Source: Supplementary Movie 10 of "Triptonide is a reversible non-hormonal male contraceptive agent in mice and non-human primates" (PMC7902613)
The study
The authors give triptonide, a compound purified from the Chinese herb Tripterygium wilfordii, by mouth to adult male mice and cynomolgus monkeys. They examine sperm shape, movement and number, and male fertility, during dosing and after dosing ends.

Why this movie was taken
It belongs to the part of the study that follows males after dosing has ended. Adult C57BL/6J male mice received one oral dose of triptonide a day (0.8 mg/kg body weight) for 4 weeks, then none for 3 weeks, after which sperm were collected from the epididymis and filmed. Companion movies show sperm from vehicle-treated mice, from mice still on the compound, and from mice taken off it after 3 months of dosing. This is a single greyscale panel without fluorescent markers; the cells are sperm with heads and tails. The file has 227 frames of 342 by 256 pixels. No clock or scale bar is visible in the frames supplied, and the frame interval and magnification are not stated.

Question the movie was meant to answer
What do sperm look like, and how do they move, 3 weeks after a 4-week course of triptonide ends?

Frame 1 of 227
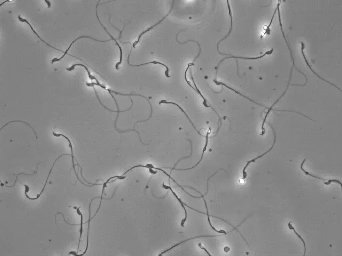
These are mature mouse sperm from the epididymis, each built to deliver a compact haploid genome. A hook-shaped head carries condensed chromatin and the acrosome. Behind it, the midpiece looks thicker and darker because mitochondria wrap the axoneme, and the long principal piece tapers away. Dynein motors slide the axonemal microtubules to bend the tail, using ATP from mitochondria and from glycolysis along the principal piece. Spermatids take this shape in the testis, and sperm gain the capacity to swim during epididymal transit.

Mouse spermiogenesis lasts about two weeks and epididymal transit one to two more, so many of these cells were probably spermatids when dosing stopped. The experiment therefore asks whether germ cells finishing development without triptonide become normally shaped, swimming sperm.

Many already show the normal plan, with hooked heads at the front of extended, gently curved flagella. Small swellings on several tails, some near the end of the midpiece, may be retained cytoplasmic droplets, which mouse epididymal sperm often carry. A few cells look folded or clumped, though overlapping neighbours could produce the same outline. Curved tails fit active beating, but a single frame cannot separate a beat from a fixed bend, so motility remains open.

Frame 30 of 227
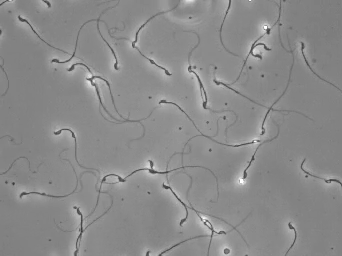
The flagella are beating, which settles the motility question for many of these cells. Several sperm keep their heads in place while their tails sweep from one curvature to the other, so active axonemes are working against heads that are probably stuck to the glass. Dynein sliding that alternates between opposite sides of the axoneme would produce these reversing bends.

At least two sperm also advance head-first. One, starting near the centre, travels four to five head lengths, and its head flashes bright at intervals. In other mouse sperm such a flash accompanies each attempted roll, though not every attempt is completed (PMC4354980), so the head is probably tipping or rolling. Another swims up from the lower edge.

Not every cell beats: a few, including some with straight tails and a sharply bent one near the right edge, barely change and may be immotile or firmly stuck.

The central cell that looked folded is really two sperm lying head to tail, which repeatedly cross and separate as they beat.

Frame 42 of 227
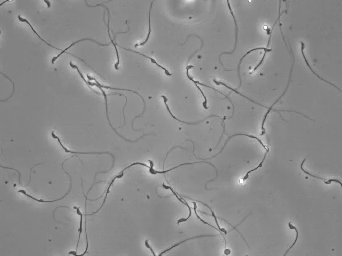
The axonemes keep cycling, and different cells run at different tempos. The sperm at the centre, with its head nearly in place, comes back to much the same tail shape about every six frames. A tight bend just behind its head opens and moves tailward, as expected when dynein sliding propagates from base to tip.

The sperm to its left is slower. Its midpiece stays hooked for most of the interval, then straightens and curves the other way, so the hook is a phase of a beat and not a fixed deformity. Lower ATP supply or weaker dynein activity could slow it, as could adhesion to the glass.

Head-first progress is small. The swimmer right of centre gains only about a head length or two and is now against a neighbour's tail, which may be obstructing it. The lower swimmer's head changes from bright to dark and hooked, consistent with rolling onto its flat face.

The straight-tailed cells and the sharply bent one at the right edge still do not beat visibly.

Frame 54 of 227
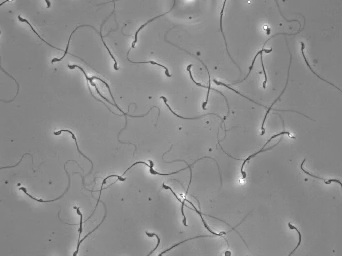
The free swimmer right of centre gets past the neighbouring tail that seemed to block it, so that contact only delayed it. Its head moves about three or four head lengths outward along a weaving path. The head turns dark and edge-defined, then bright again, which fits continued rolling as the flagellum drives it.

At the upper right, one of two crossing sperm keeps a bright head nearly in place, then swings it forward and shows a dark hook. Its beat has probably pulled the head partly free of the glass. The lower swimmer gains less, about two head lengths, and now lies against another midpiece.

The central tethered sperm completes two more six-frame beats, so its axoneme is rhythmically stable. A tethered cell at the lower left needs about twelve, bending fully one way, then back. That spread suggests differences in energy supply, dynein control or adhesion, which this movie cannot separate.

The straight-tailed sperm and the bent one at the right edge remain still.

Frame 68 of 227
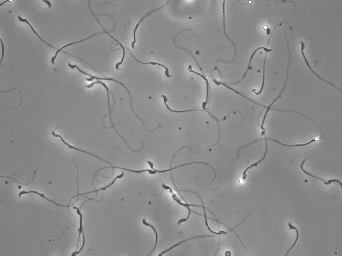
The sperm left of centre that beats slowly spends most of its cycle holding one bend, then releases it quickly. Its midpiece stays hooked through about twelve frames, then unfolds and starts to curve the opposite way within about two. Uniformly low ATP should slow both phases, so this weakens my earlier suggestion of simple energy shortage. Delayed switching of dynein between the two sides of the axoneme is more likely. In other work, raised calcium makes the mouse sperm beat asymmetric (PMC3854790), but adhesion that suddenly gives way could look the same.

A sperm to the right of the touching cells at the upper left holds still longer. Its midpiece was straight from about frame 11 to 50 and is now hooked for most of this interval, so it switches bends very rarely.

The free swimmer at the right turns its symmetric, alternating bends into progress, moving outward another three or so head lengths while its head keeps flashing. The lower swimmer slides only about one head length along its neighbour's midpiece. At the upper right, the partly freed sperm swings its head sideways with little net gain, so it probably remains restrained.

The lower-left tethered cell repeats its roughly twelve-frame beat. The straight-tailed and sharply bent cells remain still.

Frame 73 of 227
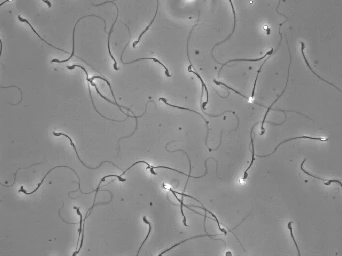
Dynein sliding is launching bends near the head and passing them down the flagellum, and the central tethered sperm now shows one bend's whole journey. The curve just behind its head in frame 68 travels through the midpiece and by frame 73 is a narrow loop in the principal piece. The tail's bending stiffness probably explains the tightening: the outer dense fibres are thickest toward the head and taper, so the same motors can curve the distal tail more sharply.

At the upper right, one of the crossing sperm holds a strongly hooked midpiece for about three frames, then straightens it within two or three. Held bends with quick release are therefore not confined to the slow sperm left of centre. Its neighbour tips its head from dark hook to bright edge, moving about one head length.

The free swimmer also gains about a head length as its tail reverses curvature once. The straight-tailed and sharply bent cells remain still.

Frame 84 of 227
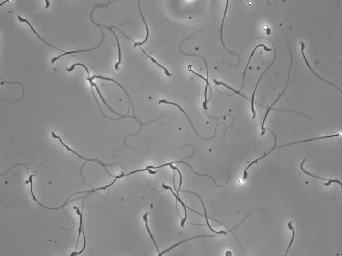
The lower swimmer's flagellum drives it out of the contact that held it. While its head overlaps its neighbour's through about frame 79, it gains little, then slides past and ends two or three head lengths ahead, its head now dark and lying against another tail. Crowding or weak adhesion, not a failing axoneme, probably explains its earlier stall.

At the upper right, the partly freed sperm swings sideways, then moves about two head lengths forward, its head turning from bright edge to dark face. Its crossing partner rebends its midpiece with its head almost fixed, so the same kind of bending yields travel only where the head is released. The free swimmer reaches the field's edge, still weaving.

The lower-left cell reverses its curvature as its head brightens, darkens and shifts slightly, so its attachment allows tipping. The central tethered sperm keeps its roughly six-frame rhythm, whereas the straight-tailed and sharply bent cells remain still.

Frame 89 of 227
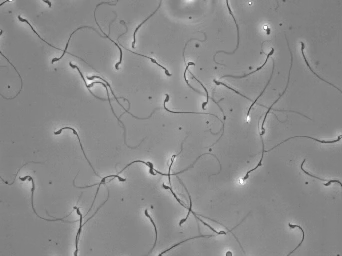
Dynein switching from one side of the axoneme to the other releases held bends in several sperm, which favours a shared beat mechanism over a defect in one cell. At the upper left, a sperm lying against two neighbours loses its midpiece hook within about two frames and is then nearly straight; at the upper right, the hooked sperm does the same and curves the opposite way. The slow sperm left of centre does the reverse, building its hook again after a straight phase.

The two neighbours, whose heads nearly touch, begin with midpieces bowed apart and end with them curved alike. Fluid coupling could align them, but so could chance overlap of two rhythms.

The lower-left cell also builds a hook, as its head swings to show its curved profile and shifts nearly a head length toward the field's edge, so its hold on the glass is probably loosening.

The lower swimmer crosses the tail it lay against, gaining one or two head lengths as its head brightens, so contact again does not stop it. The free swimmer's tail arches at the field's edge with little progress. The straight-tailed and sharply bent cells stay still.

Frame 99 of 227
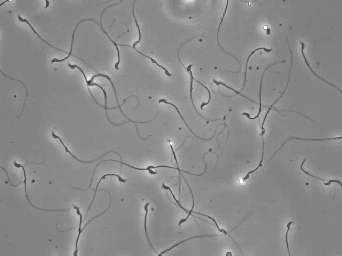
Neighbouring flagella are falling into step. The two sperm whose heads nearly touch hold matching midpiece hooks through frame 92, straighten together by 94, and are both hooked again by 99. The third sperm, which lies against them, hooks and releases one or two frames later. It began the movie almost half a cycle out of step with them, so this alignment favours coupling through fluid or contact over chance overlap.

The lower-left sperm comes loose. Its head no longer swings about one spot but works toward the field's edge while the flagellum keeps reversing its bend, so the beat has probably overcome its attachment.

Below the trio, the slow sperm left of centre keeps its hook until about frame 94, then sends that bend tailward and is curving the other way by 99. A swelling near the bend, probably a cytoplasmic droplet, does not lock its tail.

At the upper right, the lower crossing sperm tips from bright edge to dark hook as its midpiece bends sharply, swinging its head sideways. The lower swimmer gains about two head lengths, and the free swimmer's head leaves the field. The straight-tailed and sharply bent cells stay still.

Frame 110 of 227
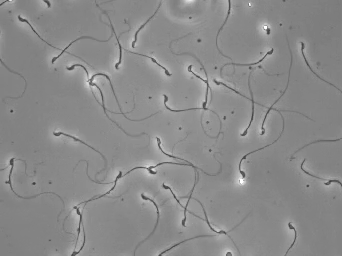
The three touching flagella left of centre complete another joint beat, which strengthens the case for coupling. Their midpieces are hooked through frame 101, nearly straight together around 105 to 106, and hooked again by 110. The third sperm again trails, keeping its bend near 103 and re-forming it last. That repeated lag suggests phase locking through fluid or head contact.

The lower-left sperm, now loose, carries its head to the field's edge by about 106 to 108. Its hook near 103 follows the previous one by about twelve frames, the tempo it had when tethered. That argues against adhesion as the cause of its slow beat and favours its intrinsic dynein cycling.

Other cells keep their own tempos: the central tethered sperm and the upper-right sperm with its head held in place repeat about every seven frames, and two cells near the lower edge every seven to ten. The tethered cell below the trio is slower, holding its hook from about 101 to 108 before straightening by 110.

The lower of the crossing sperm at the upper right opens its sharp midpiece bend by 103, advancing its head about two head lengths, then rolls from bright to dark. The lower swimmer shifts mainly sideways. The straight-tailed and sharply bent cells remain still.

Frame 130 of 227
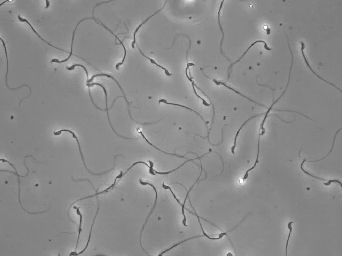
Force from the flagella becomes travel only where the head is unattached. The lower swimmer, now near the centre, gains two to three head lengths toward the trio as its dark head turns bright. The lower crossing sperm also advances about two head lengths; its head is narrow and bright from about 117 to 123, then dark and hooked again, consistent with rolling. The loosened lower-left sperm carries its head over the field's edge by about 118 and has almost left by 130.

Below the trio, two sperm whose heads touch have tails pointing opposite ways. Their heads lie side by side around 117 and 123 and stand upright by 127 to 130, while the midpieces flatten and arch. Opposed thrusts probably cancel, so the pair pivots without travelling.

The trio straightens near 116 and 124 and hooks together at 120 and 129, which still fits coupling. The tethered cell below it straightens near 111, hooks by 117 to 120, opens by 124 and is hooked again at 130. Its beat is therefore slow but regular, not stalling. The straight-tailed and sharply bent cells remain still.

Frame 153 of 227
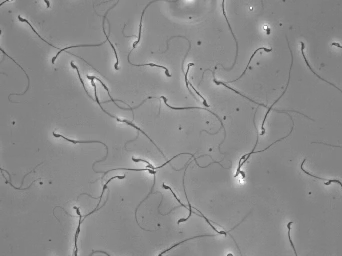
Loose sperm keep moving through their neighbours while attached ones beat in place. The clearest new case is the cell that lay just below the pair with touching heads. Its head reaches the pair by frame 134, slips back slightly, then passes across them and ends two to three head lengths farther on. Its flagellum can therefore drive it through crowding, while the pair still mostly pivots.

The lower swimmer gains about two head lengths toward the trio, its head alternating between bright and dark as if rolling. On the right, the lower crossing sperm shows a narrow bright head and nearly straight midpiece near 134 to 138, probably seen edge-on. It then turns dark and runs against a tethered neighbour. A further sperm pushes its head into the field at the upper right by about 146.

The trio still straightens and hooks together. The slow cell below it straightens at about 135 and again at 152, seventeen frames apart, after shorter cycles of roughly eleven to fourteen, so "regular" overstated its rhythm. A change in dynein switching or drag could explain this. The straight-tailed and sharply bent cells remain still.

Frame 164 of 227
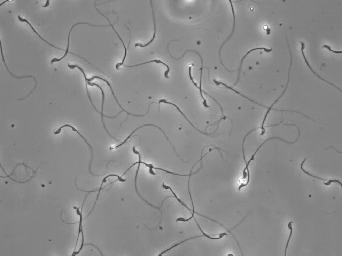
The lower swimmer turns its beat into steering. After reaching the trio's tails it veers away: its head shifts about three head lengths, mostly sideways, as its tail swings from slanting behind it to lying almost across its old heading. The head stays dark until about frame 160, then becomes small and bright, consistent with rolling. Unequal bends to the two sides could turn it, but a push from the trio tail touching its head at the start could do the same.

The sperm that crossed the pair now gains only about a head length while its midpiece sweeps back and forth, so contact with them may be holding it back.

The trio hooks by 157, straightens by 160 and hooks again at 164. The central tethered sperm also repeats its shape in about seven frames, so those axonemes keep time. The slow cell below the trio instead forms its hook by 159 and still holds it at 164, again a prolonged one-sided bend. The straight-tailed and sharply bent cells remain still.

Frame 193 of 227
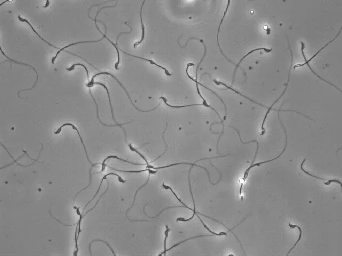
Freely beating flagella keep carrying sperm into the field. The one already visible at the upper right swims inward, crosses a straight-tailed sperm around frames 174 to 183, and ends three to four head lengths from its start; the crossed cell neither beats nor shifts, so a push does not restart it. Another swims up from the lower edge after about 176, gaining some three head lengths.

The lower swimmer keeps turning away from the trio, advancing about two head lengths as its head goes from bright to dark and hooked. The sperm that crossed the touching pair has stalled: its midpiece sweeps while its head barely moves, probably held by neighbours or glass.

The trio straightens and hooks together three more times, roughly every nine frames, which supports sustained coupling. The third member no longer lags: near 168 and 176 it straightens with its neighbours or slightly before one of them, so the locking leaves some freedom of phase. The slow cell below it holds its hook until about 176, straightens at 178, reverses, and is hooked again from about 184 through 193. Its re-bending is therefore quick, and the long part of its cycle is the hold. The sharply bent cell remains still.

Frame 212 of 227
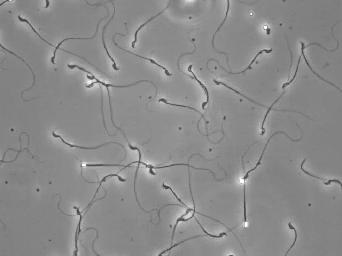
Several loose sperm turn their beat into net travel, and two seem to roll until the bending plane faces away from the viewer. The lower swimmer leaves the trio's tails and gains about two head lengths; its head is dark near frame 202, bright from 204, and by 212 its curved midpiece looks like a straight rod. A sperm on the right gains about three head lengths and also ends rod-straight with a bright head. Both were bending earlier, so edge-on viewing explains this better than stiffness.

The upper-right sperm advances about two head lengths and the one from the lower edge about three, each ending against a neighbour. The sperm that crossed the pair still sweeps its midpiece without travelling.

In the trio, the third member is still straight at 206 while the others hook; all are hooked by 209, so a short lag has returned. The slow cell below opens by 196, re-hooks by 203, holds that bend to about 209 and is open again by 212. The straight-tailed and sharply bent cells remain still.

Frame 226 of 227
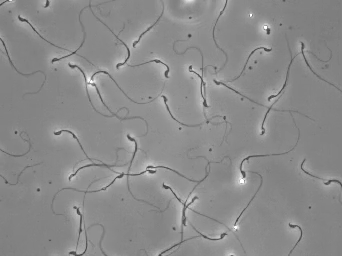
The two rod-straight sperm start bending in view again, which supports edge-on viewing over stiffness. The lower swimmer's tail is curved by frame 217, its head is dark by 219, and it arches strongly at 221 and 226 while gaining about two head lengths. The sperm on the right curves from 214 to 217, though its head turns bright again by 224.

The trio repeats its shapes about nine frames apart (212 and 221, 217 and 226). The midpieces of its two members with touching heads run parallel, then bow apart, so "together" meant a shared rhythm, not identical curvature. The slow cell below now also hooks at 217 and 226, but its cycles have ranged from about nine to twenty-seven frames, so this match is probably brief chance. A tethered sperm beside the trio, not touching its heads, also has a similar tempo, yet over the whole movie it has made about 26 beats to the trio's 24. Similar intrinsic dynein cycling alone would let phases drift like that; the trio's have not, which favours coupling.

Three weeks after dosing, this field contains many hook-headed sperm with extended, beating flagella, some of them progressive. The straight-tailed and sharply bent cells remain still. Recovery is plausible, but judging its extent needs counts and the companion movies.

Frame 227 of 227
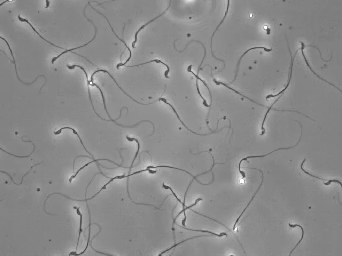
Over this single frame, dynein-driven bending shows mainly as changes of shape. With many of these cells cycling in about seven to ten frames, one frame is only a fraction of a beat. The central tethered sperm gives the clearest step: its flagellum goes from one broad arch to a shallow S as an opposite curve appears near the head, while the head swings from upright to nearly flat. The head probably turns because it must balance the torque of the bending tail; with the head held near one spot, none of this is travel.

Below it, the sperm that crossed the touching pair tightens the bend behind its head, which tips the same way. Near the lower edge, one arched midpiece nearly straightens. The trio stays hooked, so this step cannot test its coupling.

The straight-tailed and sharply bent cells remain still. The movie thus ends with beating and immotile sperm side by side, the beating ones in the majority.

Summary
These epididymal mouse sperm convert ATP into travelling flagellar bends: dynein slides axonemal microtubules, and alternating activity on opposite sides reverses the bend. From frames 1 to 30, many tails change curvature, showing live axonemes. Whether a beat yields travel depends largely on attachment. Sperm whose heads stay in place, probably stuck to the glass, swing their tails, while looser ones advance head-first. Their heads alternate between bright and dark, consistent with attempted rolling, although in other mouse sperm such flashes do not prove a completed roll (PMC4354980). One free swimmer crosses the right half and its head leaves by frame 99. A lower-left sperm, tethered at first, comes loose after about frame 85 and has almost left by 130 with its roughly twelve-frame beat unchanged. A lower swimmer reaches a trio of touching sperm near 153, veers off by 164 and keeps swimming to 227. New swimmers enter from about 146. Contact delays several cells without stopping their beat. Many tethered cells repeat a shape every seven to ten frames, others more slowly, and some hold one bend before releasing it. About three-quarters of some 32 sperm visible in frame 1 beat; the rest, mostly straight-tailed, never visibly do. The field keeps this mixture, with no clear overall decline in beating.

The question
The movie answers this partly. Three weeks after a 4-week course, many sperm have hooked heads and extended tails (frames 1, 99 and 227). Many beat, and several progress, as frames 54, 84, 193 and 212 show. Apparent kinks near the head often straighten; the sperm right of the trio is hooked in frame 68 but nearly straight in 99. Some sperm remain still throughout. The companion fields give a scale: the part of the sperm outline that stays put over 30 frames is small here (7 to 17%, depending on threshold) and in the vehicle movie (4 to 19%), but about 60% in the movie from mice dosed for 4 weeks, where most tails are still or barely wave and several are sharply kinked. This field therefore looks like the vehicle field, which fits recovery. With one field per condition and unknown frame intervals, it cannot give the fraction recovered, swimming speed, sperm number or fertility.

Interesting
First, the touching trio hooks and straightens together about every nine frames. One member starts nearly half a cycle out of step (frames 1 to 26), and from about frame 31 its releases fall within about a frame and a half of a partner's, 24 beats for 24. A neighbour not touching their heads makes about 26 beats in the same time. Fluid or contact coupling is therefore likely, with moderate confidence because this is one group. In other flagella, fluid forces alone can synchronise unconnected neighbours (PMC4113993). Phase tracking before and after separating the sperm with a micropipette would test it.

Second, some sperm hold a midpiece bend, then release it within two or three frames. The slow one below the trio has cycles of about nine to twenty-seven frames; the one to the trio's right keeps a straight midpiece for some forty to seventy frames between hooks of about twenty. Delayed dynein switching, perhaps calcium-dependent, could explain this, as could adhesion, though the lower-left sperm kept its slow tempo after coming loose. The pattern is secure, the cause is not. High-speed calcium imaging, calcium buffering and non-stick chambers would help.

Third, non-beating sperm persist beside active ones, some with normal-looking outlines. The vehicle field also has some, so they need not be left from exposure; they could be dead or stuck. The stillness is clear, the cause unknown. The "sharply bent" one may be two overlapping cells, so I would not call it a deformity. Viability stains, ATP reactivation after demembranation and counts over many fields would separate these.

